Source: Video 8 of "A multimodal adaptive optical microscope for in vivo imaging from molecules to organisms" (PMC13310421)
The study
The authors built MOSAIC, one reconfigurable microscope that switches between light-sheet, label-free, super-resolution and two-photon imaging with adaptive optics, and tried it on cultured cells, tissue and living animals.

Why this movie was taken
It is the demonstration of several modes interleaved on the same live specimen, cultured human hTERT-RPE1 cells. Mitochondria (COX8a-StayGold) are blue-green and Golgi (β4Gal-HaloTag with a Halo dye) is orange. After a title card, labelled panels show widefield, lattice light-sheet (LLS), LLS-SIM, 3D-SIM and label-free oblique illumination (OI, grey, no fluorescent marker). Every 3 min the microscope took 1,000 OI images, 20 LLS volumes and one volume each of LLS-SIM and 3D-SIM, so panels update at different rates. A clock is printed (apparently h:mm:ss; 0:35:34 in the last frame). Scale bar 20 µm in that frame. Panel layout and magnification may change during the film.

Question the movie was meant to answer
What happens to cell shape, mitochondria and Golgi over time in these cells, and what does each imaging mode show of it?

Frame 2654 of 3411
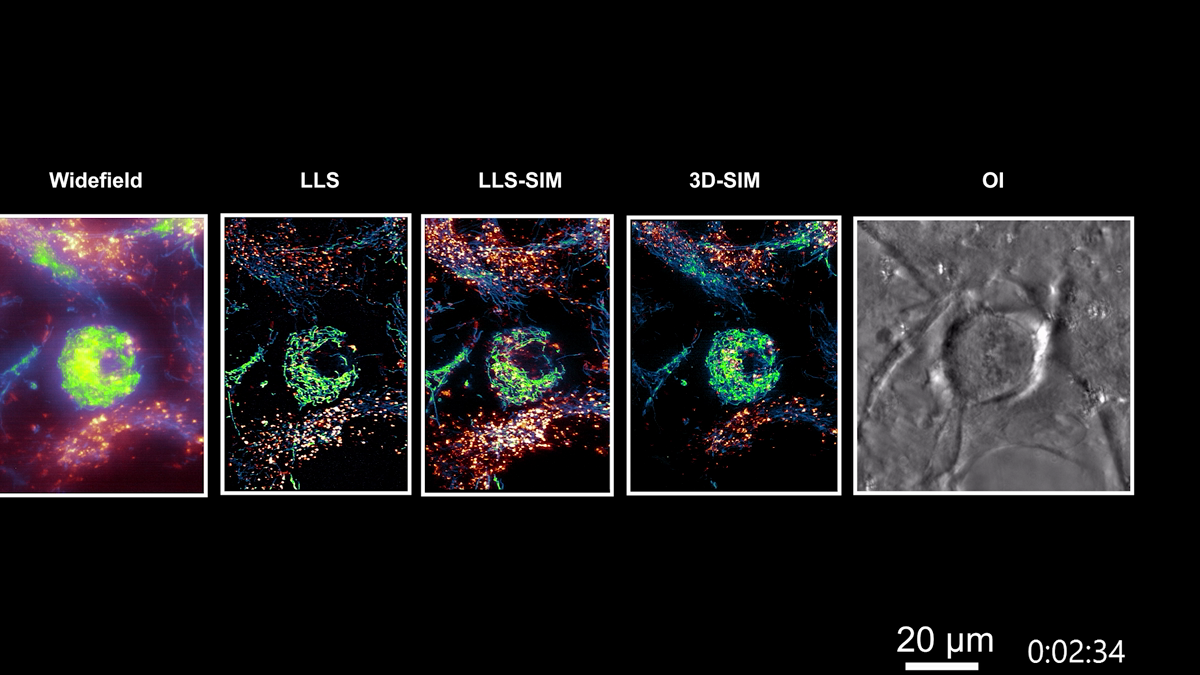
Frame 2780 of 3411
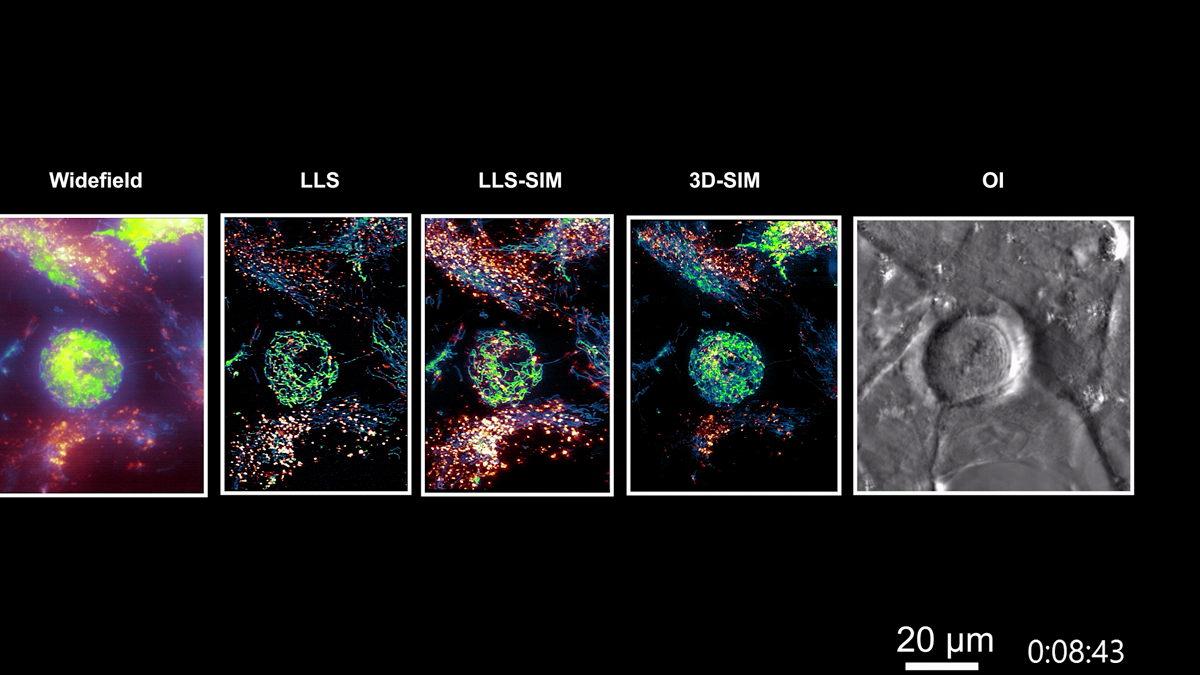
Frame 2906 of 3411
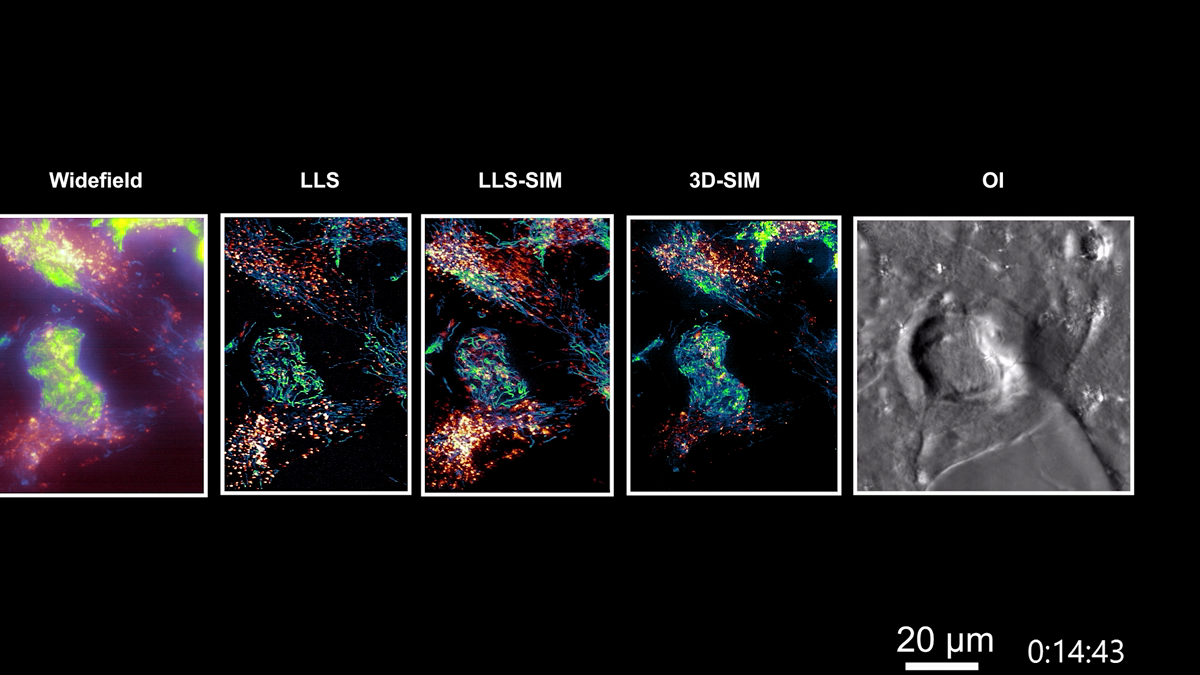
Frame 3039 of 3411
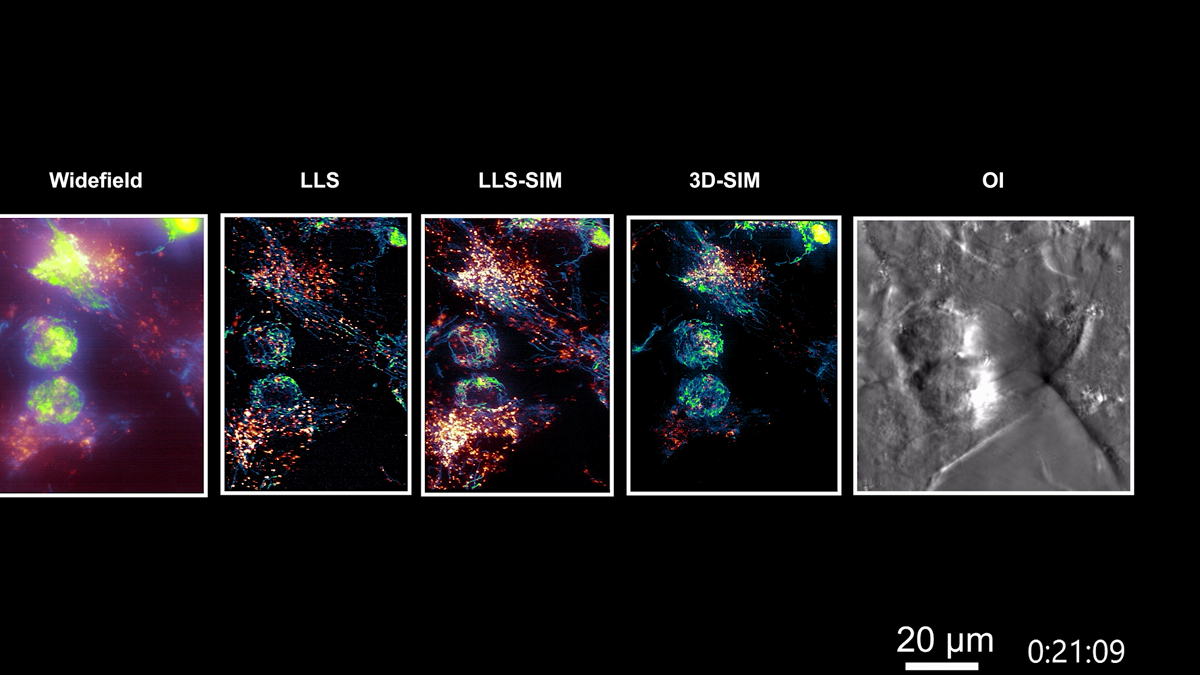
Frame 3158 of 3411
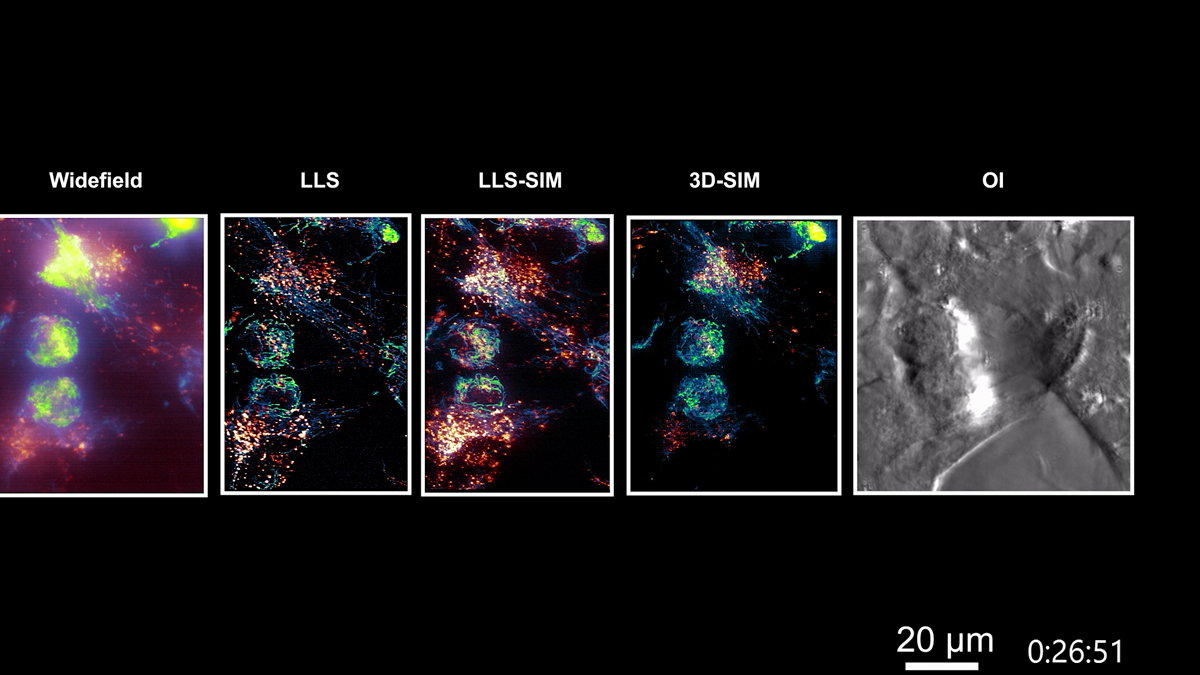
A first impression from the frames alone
Mitochondria close over a one-sided clear zone shortly before the cell elongates, as its surface smooths. Seen: the basket starts as a crescent open on one side. The clear zone shrinks at the 0:02:51 and roughly 0:06:00 updates while basket diameter stays about 20 µm. Over the same updates the ragged OI rim becomes a smooth band, and the cell is bilobed by 0:11:51. Known: the spindle region normally excludes mitochondria, and in HeLa cells metaphase mitochondria detach from microtubules and are moved by actin. Inference: completion of rounding, or cortical and cytoplasmic actin, may redistribute mitochondria just before anaphase and even out a lopsided distribution before they are shared. Tilting of a basket that keeps its shape is the main alternative.

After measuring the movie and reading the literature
Mitochondria close a gap before cell division
In one dividing human cell, filmed once, an off-centre zone without mitochondria shrinks step by step over about nine minutes before the cell elongates; whether the cell's contents turned, the cell rounded up, or mitochondria moved into the gap cannot be told from this film.

This concerns one cell in one movie (1 of 1), and the cause cannot be tested with what is shown: there is no DNA, spindle or actin label, and only the first time point is displayed in depth.

What is seen is solid. A rounded RPE1 cell begins with its mitochondria as a crescent around an off-centre empty zone and is bilobed about 12 minutes later. The area of the empty zone falls in four of four fluorescence modes between the first and fourth update cycle, for example 53, 44, 19 and 12 µm² in lattice light-sheet, with 1-4 µm² spread inside a cycle. The basket stays about 21 µm wide, and mitochondrial signal drops, so brightening is not the reason. Not every measure agrees on the first step: the largest empty circle is flat or grows then in LLS, and falls only afterwards; angular evenness improves early but slips back in cycle 3 or 4. The label-free rim widens and becomes less mottled, but its outline does not smooth steadily.

Why it closes is open. At the start the gap is a leaning column through nearly all imaged sections, and the cell later divides in the image plane, so a mitochondria-free spindle territory turning into the plane while the cell finishes rounding is my leading reading, at 0.45. I tested its simplest form by rotating the starting stack in 12 directions. The result is mixed. Turns of 45° shrink the gap enough in 4 of 12 directions for 3D-SIM and 2 of 12 for LLS, and 75° in most. But with the lean removed, turns of 15-30° succeed in 0 of 12, often enlarge the gap in 3D-SIM, and the rotated basket narrows while the real one does not. A purely rigid tilt is therefore weak, though the 10 µm slab lacks the top of the cell, so it is not refuted. Real spreading of mitochondria stands at 0.35.

Either answer would be familiar. Control HeLa cells with uneven mitochondria regain symmetry around division (PMC4228054), metaphase actin mixes mitochondria, and tilted prometaphase spindles are documented. What is left as new is one RPE1 example before visible elongation.

The paper prints the later half of the closing in Fig. 2f without remark and omits the crescent stage. Neither of the two other movies opened has a comparable cell.

Verdict: observation confirmed in one cell; mechanism undecided. The authors' own later volumes, registered in 3D, would separate turning from in-filling; a chromatin dye would identify the empty zone.

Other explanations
(1) True in-filling, mitochondria free of microtubules spread by actin/Myo19: 0.35, alone or combined. For: angular unevenness falls early without gain in mitochondrial area; small rigid turns do not explain it; restoration of symmetry in control HeLa cells is published (PMC4228054). Against: no actin data; unevenness rises again in cycle 3 (LLS) or 4 (LLS-SIM). (2) Slab sampling or change of cell height/focus alone: 0.1. Both stacks cover 10 µm, 3D-SIM is still bright in the last section while LLS fades above the middle; this probably explains the larger starting gap in LLS (53 vs 15 µm²). (3) Intact nucleus breaking down: 0.07. Golgi already scattered, cell round, no nuclear outline in OI, bilobed about 12 min later, short for prophase to anaphase (established knowledge); no marker excludes it. (4) Threshold, bleaching, display or splice artefact: 0.03; hole area falls in 4 of 4 modes while signal drops, though the first step depends on the measure.

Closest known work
Nearest: PMC4228054 (opened; Myo19). Same: control HeLa cells with occasional mild mitochondrial asymmetry at metaphase restore symmetry, shown for an example cell before division. Differs: HeLa after STLC release with a tubulin marker, restoration described during anaphase. Left as new: only that 1 unsynchronised RPE1 cell shows a one-sided gap closing before visible elongation, in several modes. PMC11076292 (opened): metaphase actin wave and comet tails mix mitochondria; different data, actin labelled. PMC4619738 (opened): HeLa spindle angles above 20° called typical of prometaphase, rocking in about 20% of controls, incomplete rounding linked to tilt; no mitochondrial gap. PMC8595210 (opened): review, mechanisms of mitotic redistribution remain unclear. PMC9101661 and PMC11346515, opened: no mitochondrial gap in passages returned.

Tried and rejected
A check's empty-circle outputs (rmax, holeoff, ang) are invalid from a masking error; replaced in a check. Rotation tests in checks used an uncalibrated scale (basket 27 µm or more) and gave conflicting answers; superseded by a check, whose lean-kept stacks still measure 27 µm across. The a check edge check was limited by its crop at the top of the panel. Steady smoothing of the OI outline not found. Golgi signal inside the gap inconclusive. Registration between time points impossible: only t=0 is shown in z. No other dividing cell available.

